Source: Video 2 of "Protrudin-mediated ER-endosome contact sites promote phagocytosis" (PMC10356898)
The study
The authors work with RPE1, an immortalised human retinal pigment epithelial cell line, and ask how endosomes are involved when these non-professional phagocytes deal with dead-cell material that exposes the lipid phosphatidylserine (PS). As artificial cargo they use 4 µm silica beads coated with PS-containing liposomes.

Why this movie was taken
To test the beads as a tool for studying phagocytosis. Live RPE1 cells transiently express pHluorin-LAMP1-mCherry; no other genetic treatment is mentioned. LAMP1 is a late endosome and lysosome membrane protein. pHluorin (green) is pH-sensitive: bright at neutral pH, lost in acid. mCherry (magenta) remains visible in acidic compartments. PS-beads were added immediately before filming. Single panel, no brightfield channel, so beads are not shown directly. White arrowheads in the frames were added by the authors. The printed clock runs from 0 to 180 min over 7 frames (about 30 min apart if evenly spaced). Scale bar 10 µm.

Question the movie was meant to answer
What happens between the cell and the added beads over time, and what do the green and magenta signals show about it?

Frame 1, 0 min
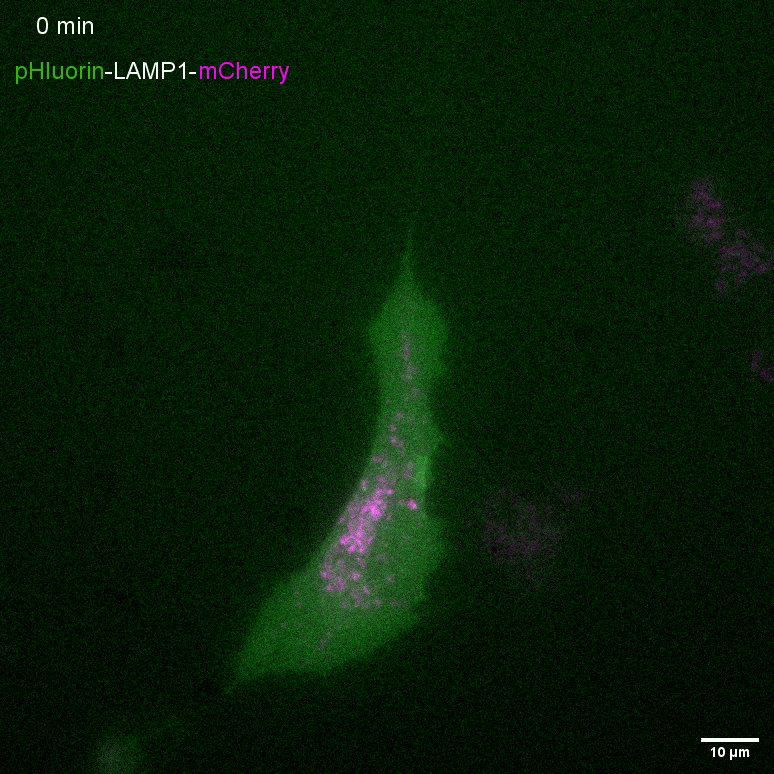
This RPE1 cell is at rest with respect to the cargo: its LAMP1 sits in two pools, and no bead has visibly been engaged. LAMP1 spans the membrane once; the reporter's name and known LAMP1 topology place pHluorin on the luminal side, which faces the medium when LAMP1 is at the cell surface, and mCherry on the cytosolic tail. The diffuse pHluorin across the whole cell, out to its thin tip, therefore probably reports LAMP1 in the plasma membrane, perhaps raised by overexpression. The mCherry puncta lacking matching pHluorin are acidic late endosomes and lysosomes, packed mostly in the middle of the cell, probably beside the nucleus, with a few strung along the narrow extension. Surrounding cells show only faint mCherry puncta, and one a weak diffuse pHluorin, so they probably express little reporter.

In other phagocytes, PS receptors or bridging molecules bind such cargo, actin drives membrane around it, and the sealed phagosome acidifies and fuses with lysosomes. Here a 4 µm bead should become visible only through the membrane that wraps it: pHluorin with some mCherry while that membrane encloses neutral fluid, mCherry alone after acidification. No such ring is present yet. A brighter pHluorin strip along one flank is probably a membrane fold or ruffle; bead contact there cannot be judged.

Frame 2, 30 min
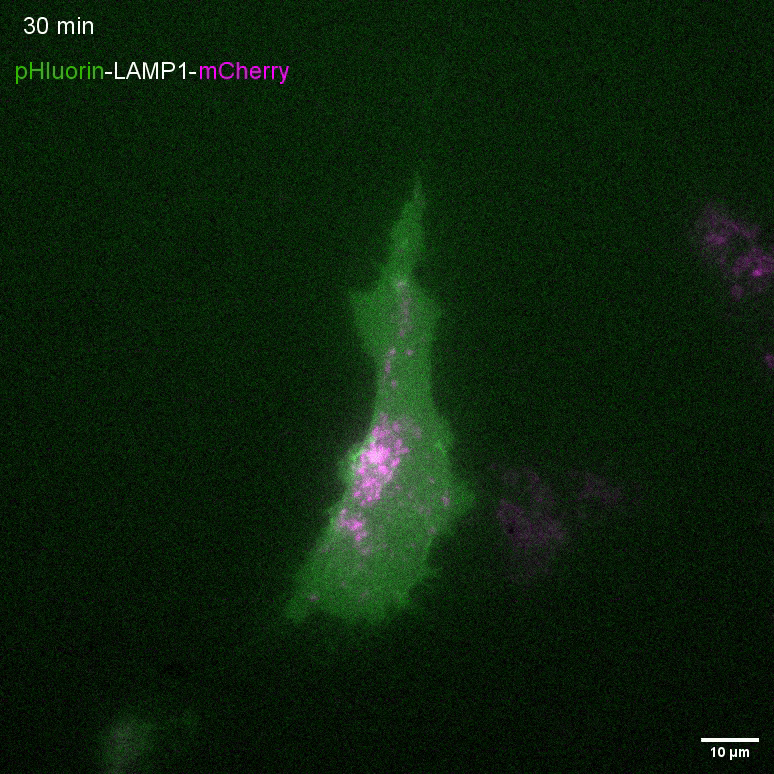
The cell is remodelling its surface and drawing its acidic LAMP1 compartments together, but it has not visibly enclosed a bead. The narrow process has lengthened by about 7 µm while the broad end has drawn in by roughly 9 µm and become jagged. Two neighbours also shift by 3–4 µm, so part of the apparent displacement is shared drift, already subtracted here; the remainder is the cell's own motility, probably actin-driven extension and contraction.

The mCherry-positive late endosomes and lysosomes have gathered from a long band into a somewhat shorter, denser cluster, probably by dynein transport toward the centrosome, though the contraction of the cell could also crowd them. Most remain pHluorin-poor, so they are still acidic.

Beside this cluster, the membrane now bulges outward with a bright, curved pHluorin edge, so LAMP1 there faces neutral fluid. The bulge is a few micrometres across and could be an early cup around a bead, but a ruffle fits equally well without a closed ring. On the opposite flank the pHluorin strip has shrunk to a small spot at about the same place, so that fold has mostly, but not entirely, relaxed.

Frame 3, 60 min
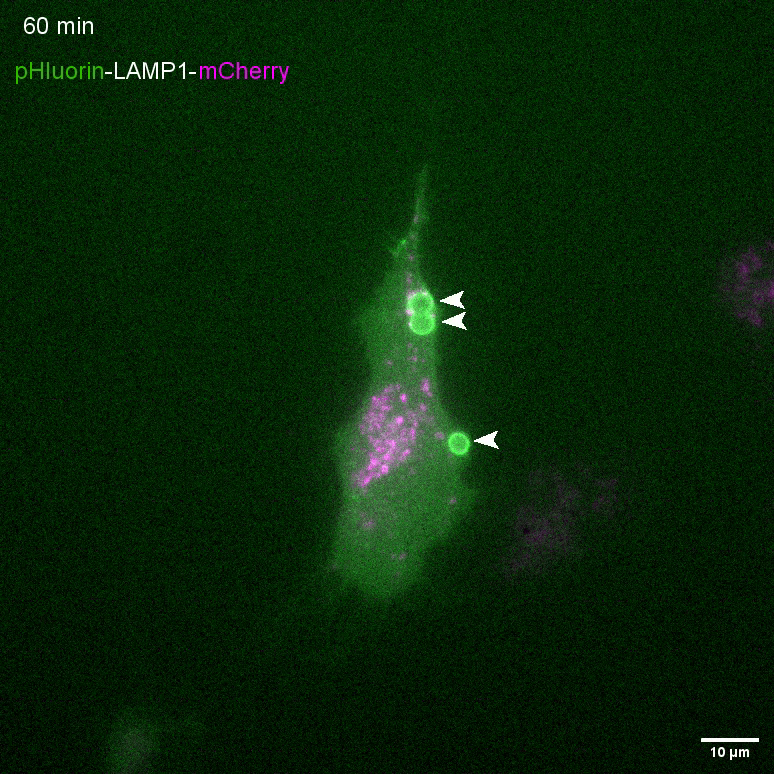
The cell has now wrapped membrane around three beads: complete pHluorin rings about 4 µm across, matching the cargo, have appeared since 30 min. Two touch each other at the base of the narrow process, and a slightly smaller one sits at the cell's flank, within about 3 µm of the pHluorin spot left there at 30 min, so that fold may have been an early bead contact. PS receptors and actin probably drove the wrapping, though neither is labelled.

The bright pHluorin means LAMP1 in these membranes faces near-neutral fluid. Each ring also carries a thin, faint mCherry outline, as expected when both tags of the reporter fluoresce, although some pHluorin bleed-through could add to it. The beads are therefore either in cups still open to the medium or in sealed phagosomes that have not acidified; a ring in one optical plane cannot distinguish these. Membrane seen edge-on may explain the brightness, but late endosomes or lysosomes could also have added LAMP1. Brighter mCherry spots abut the paired rings, consistent with docking or early fusion, but not proof of either.

The main acidic cluster has become wider without lengthening, and remains apart from all three beads. The 30-min bulge has flattened without leaving a ring, which favours a ruffle over a cup.

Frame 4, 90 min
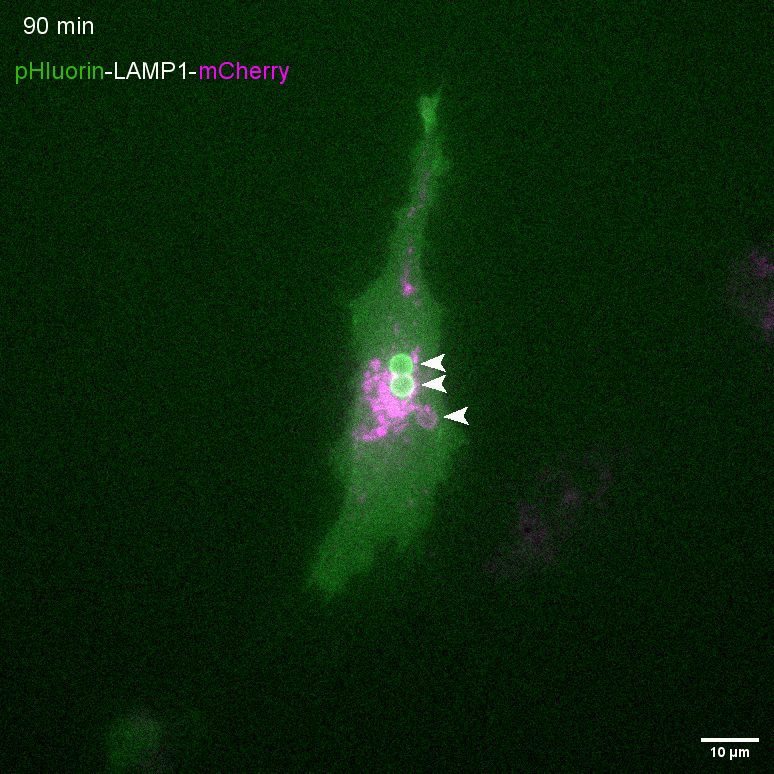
The cell has brought all three beads close to its acidic compartments, and the phagosome from the flank has now acidified. It sits about 7 µm further in, with its pHluorin gone and its thin mCherry ring remaining, slightly stronger than at 60 min. LAMP1 therefore remains in that membrane while its lumen has turned acidic, probably through V-ATPase pumping, although lysosomal proteases could also have removed pHluorin. Either reading implies the bead was sealed inside.

The paired beads have moved about 11 µm away from the narrow process, probably by dynein along microtubules, and the cluster of late endosomes and lysosomes has shifted about 6 µm the opposite way, so cargo and cluster have met. The cell body did not simply carry the pair, because it shifted with the cluster, toward the narrow process. Both paired beads still carry bright pHluorin, so neither is strongly acidic. The one deeper in the cluster now also shows a full mCherry-rich rim, about twice as bright as at 60 min, consistent with LAMP1 delivery by fusion before full acidification, though crowded lysosomes could overlap it; its partner keeps a much fainter rim. Maturation therefore runs bead by bead, even between neighbours.

The acidic cluster has compacted further around the arriving cargo, while the narrow process has lengthened by about 15 µm.

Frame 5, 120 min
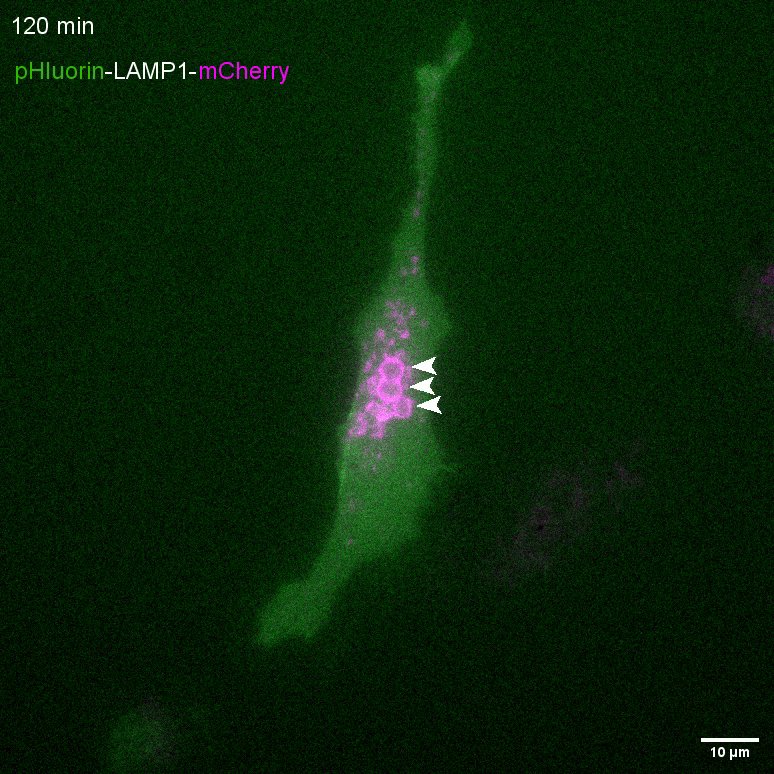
The cell has now acidified all three phagosomes: the paired beads have lost their pHluorin since 90 min and are outlined by strong mCherry rings. The plasma membrane keeps its diffuse pHluorin at the same level, so bleaching is an unlikely cause; V-ATPase acidification, perhaps with proteolysis of the luminal tag, fits better. This also argues that both beads are sealed inside.

The phagosomes have gained LAMP1 as well. The outer bead of the pair had only a faint mCherry rim at 90 min and now has a full, bright ring, while the first phagosome to acidify has a stronger rim than before. Late endosomes and lysosomes crowding these rims probably fused with them, although tightly docked vesicles could add to the signal. The first phagosome shows that acidification can precede much of this LAMP1 gain, as in other epithelial lines, where beads acidified within about 4 min of uptake but met lysosomes only after more than an hour (PMC2699028).

That phagosome has moved about 5 µm inward to join the pair, probably by dynein. Some acidic vesicles have spread toward the narrow process, and the cell has stretched by 11–13 µm at each end.

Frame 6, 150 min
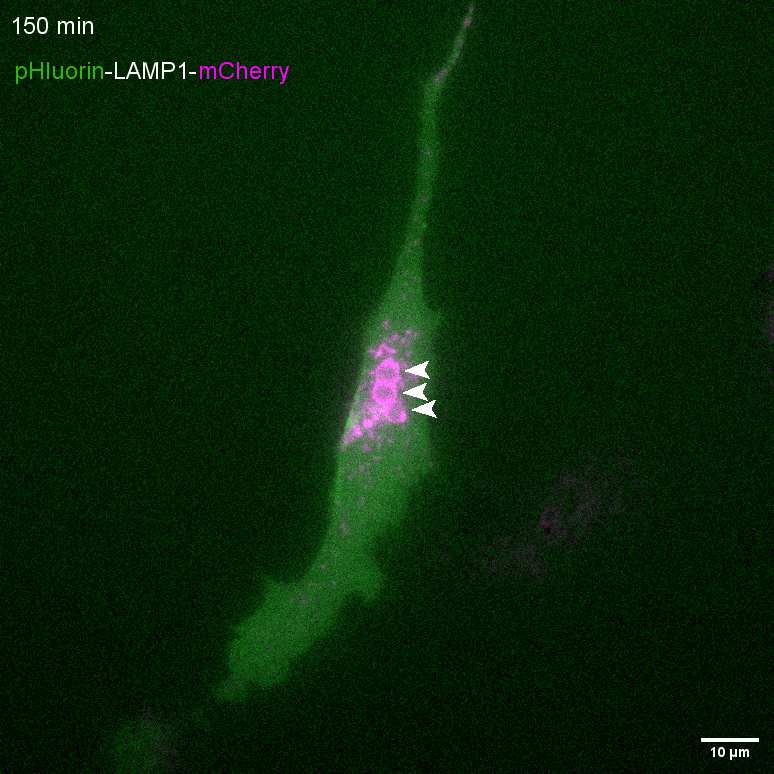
The three phagosomes have settled into a late, lysosome-like state: 30 min or more after acidifying, none has regained pHluorin, so each remains sealed and acidic. Their mCherry rims are about as thick as at 120 min and only slightly brighter on the pair, so most of the visible LAMP1 gain was complete by then. A bright mCherry patch now sits on the rim of the first phagosome to acidify, probably a docked or fusing lysosome; a still frame cannot tell which.

The phagosomes have moved only about 1 µm and stay within the acidic cluster, so inward transport is essentially over. Vesicles just beyond the pair, toward the narrow process, have partly drawn back, but several acidic puncta now line the far tip of that process, and other faint ones dot the opposite end, so late endosomes and lysosomes are also moving outward, probably on microtubules.

The opposite end has advanced roughly 12 µm and broadened into a ragged, lamella-like sheet, probably by actin polymerisation, while the tip of the narrow process has thinned from a flattened end into a strand that runs out of the field. The cell can therefore keep spreading while holding its cargo centrally.

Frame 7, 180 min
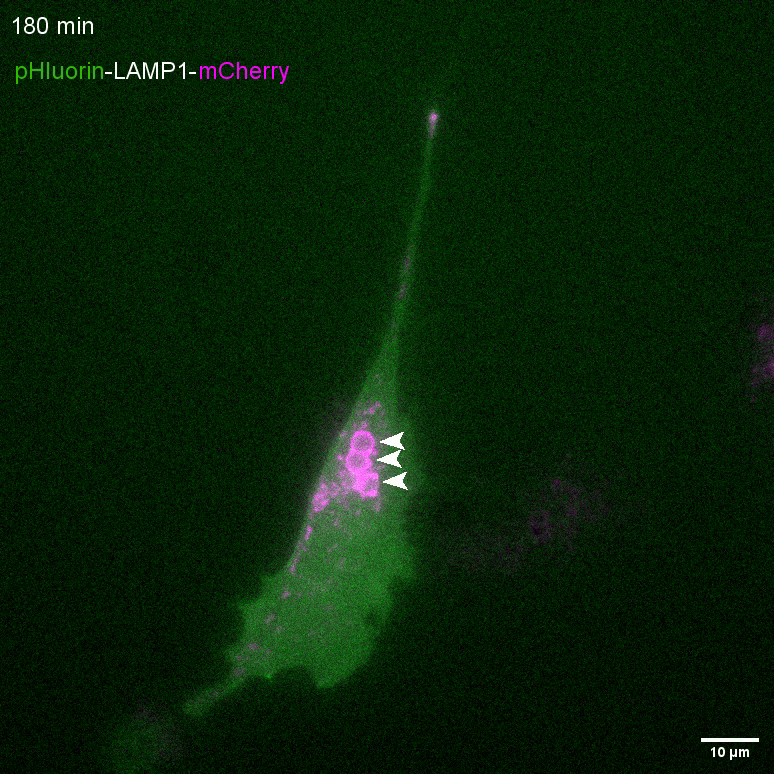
The cell has now reversed its course and is migrating as a unit with its acidic cargo on board. Over the first 90 min its body shifted toward the narrow process; it is now withdrawing that process, by at least 19 µm, leaving a thin tail with a small mCherry-rich bulb where acidic puncta lined the tip at 150 min. Its opposite end has broadened into a wide, ragged lamella about 25 µm across, probably through actin polymerisation at the front and actomyosin contraction at the rear. The three phagosomes have moved about 13 µm toward the lamella while keeping their order and nearly the same spacing. The cell body and the acidic cluster have shifted similarly, so the phagosomes were probably carried along rather than transported individually.

All three still lack pHluorin and keep strong mCherry, so the paired phagosomes have stayed acidic for at least 60 min and the first for at least 90 min. The pair's rims are unchanged in size and thickness, whereas several bright mCherry patches now crowd the first phagosome, consistent with lysosomes docking on it or continuing to fuse. Other late endosomes and lysosomes now line one flank into the lamella, probably moving outward on microtubules.

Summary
RPE1 cells can wrap PS-coated cargo in membrane, seal it inside, acidify it and give it a lysosome-like LAMP1 coat. At 0–30 min, LAMP1 lay diffusely over the cell, probably in the plasma membrane, and in acidic, mCherry-positive late endosomes and lysosomes; no bead was visibly enclosed. By 60 min, three complete, bead-sized pHluorin rings, each with a faint mCherry outline, showed that membrane had wrapped three beads, with LAMP1 facing near-neutral fluid. By 90 min, the flank phagosome had moved inward and lost pHluorin, keeping a thin mCherry rim, while the still-neutral pair and the lysosome cluster had moved toward each other and met. By 120 min, the pair had also lost pHluorin, and all three had stronger mCherry rims, probably through fusion with late endosomes and lysosomes; the rims changed little afterwards, apart from patches on the first phagosome. At 150–180 min, all stayed pHluorin-negative as the cell, which had first shifted toward its narrow process, reversed, advanced a broad lamella and carried them along. V-ATPase probably drove acidification; it was not labelled.

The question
The cell engulfs the beads, brings them together with its lysosomes and turns them into acidic, LAMP1-positive phagosomes. Bright pHluorin rings with faint mCherry (60 min) report LAMP1 around beads in neutral surroundings; mCherry rims without pHluorin (one phagosome at 90 min, all three from 120 min) report acidification while LAMP1 stays. The movie shows this sequence clearly for three beads in one cell, and supports the beads as a phagocytosis tool. It answers only partly when sealing happens and how LAMP1 arrives: in the study's other movie a bead goes from open cup to closed-looking ring within a few minutes, so 30-min intervals miss closure, and docking cannot be separated from fusion. Without uncoated beads, PS dependence is untested; digestion is not shown, and proteolysis could contribute to pHluorin loss.

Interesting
First, LAMP1 surrounds beads before they acidify, with pHluorin about three times the diffuse cell signal or more (60 min). Late endosomes or lysosomes may supply membrane during wrapping; in the study's other movie, FYCO1- and VAMP7-positive endosomes gather at the base of the cup. The enrichment is clear, the source uncertain, since edge-on membrane looks brighter. Comparing it with a plasma-membrane marker, filming every minute and blocking lysosome exocytosis would test this.

Second, phagosomes in one cell mature on separate schedules: the flank phagosome acidified by 90 min with little mCherry, while the pair was still neutral then, although one of them already had a strong mCherry rim among lysosomes. Proximity, and perhaps LAMP1 delivery, may not be sufficient; sealing time may set the pace. In other epithelial lines, acidification followed uptake within about 4 min and lysosome fusion took over an hour (PMC2699028). I am confident of the asynchrony, not its cause. A membrane-impermeant quencher or dye would time sealing, and a V-ATPase inhibitor would test the acidification step.

Third, acidic puncta line the tip of the narrow process at 150 min, and an mCherry-rich bulb marks the end of the trailing process at 180 min. Acidic vesicles may be stranded there as the tail retracts, or shed with it. This is speculative; longer filming with a lysosomal dye and a migrasome marker would help.

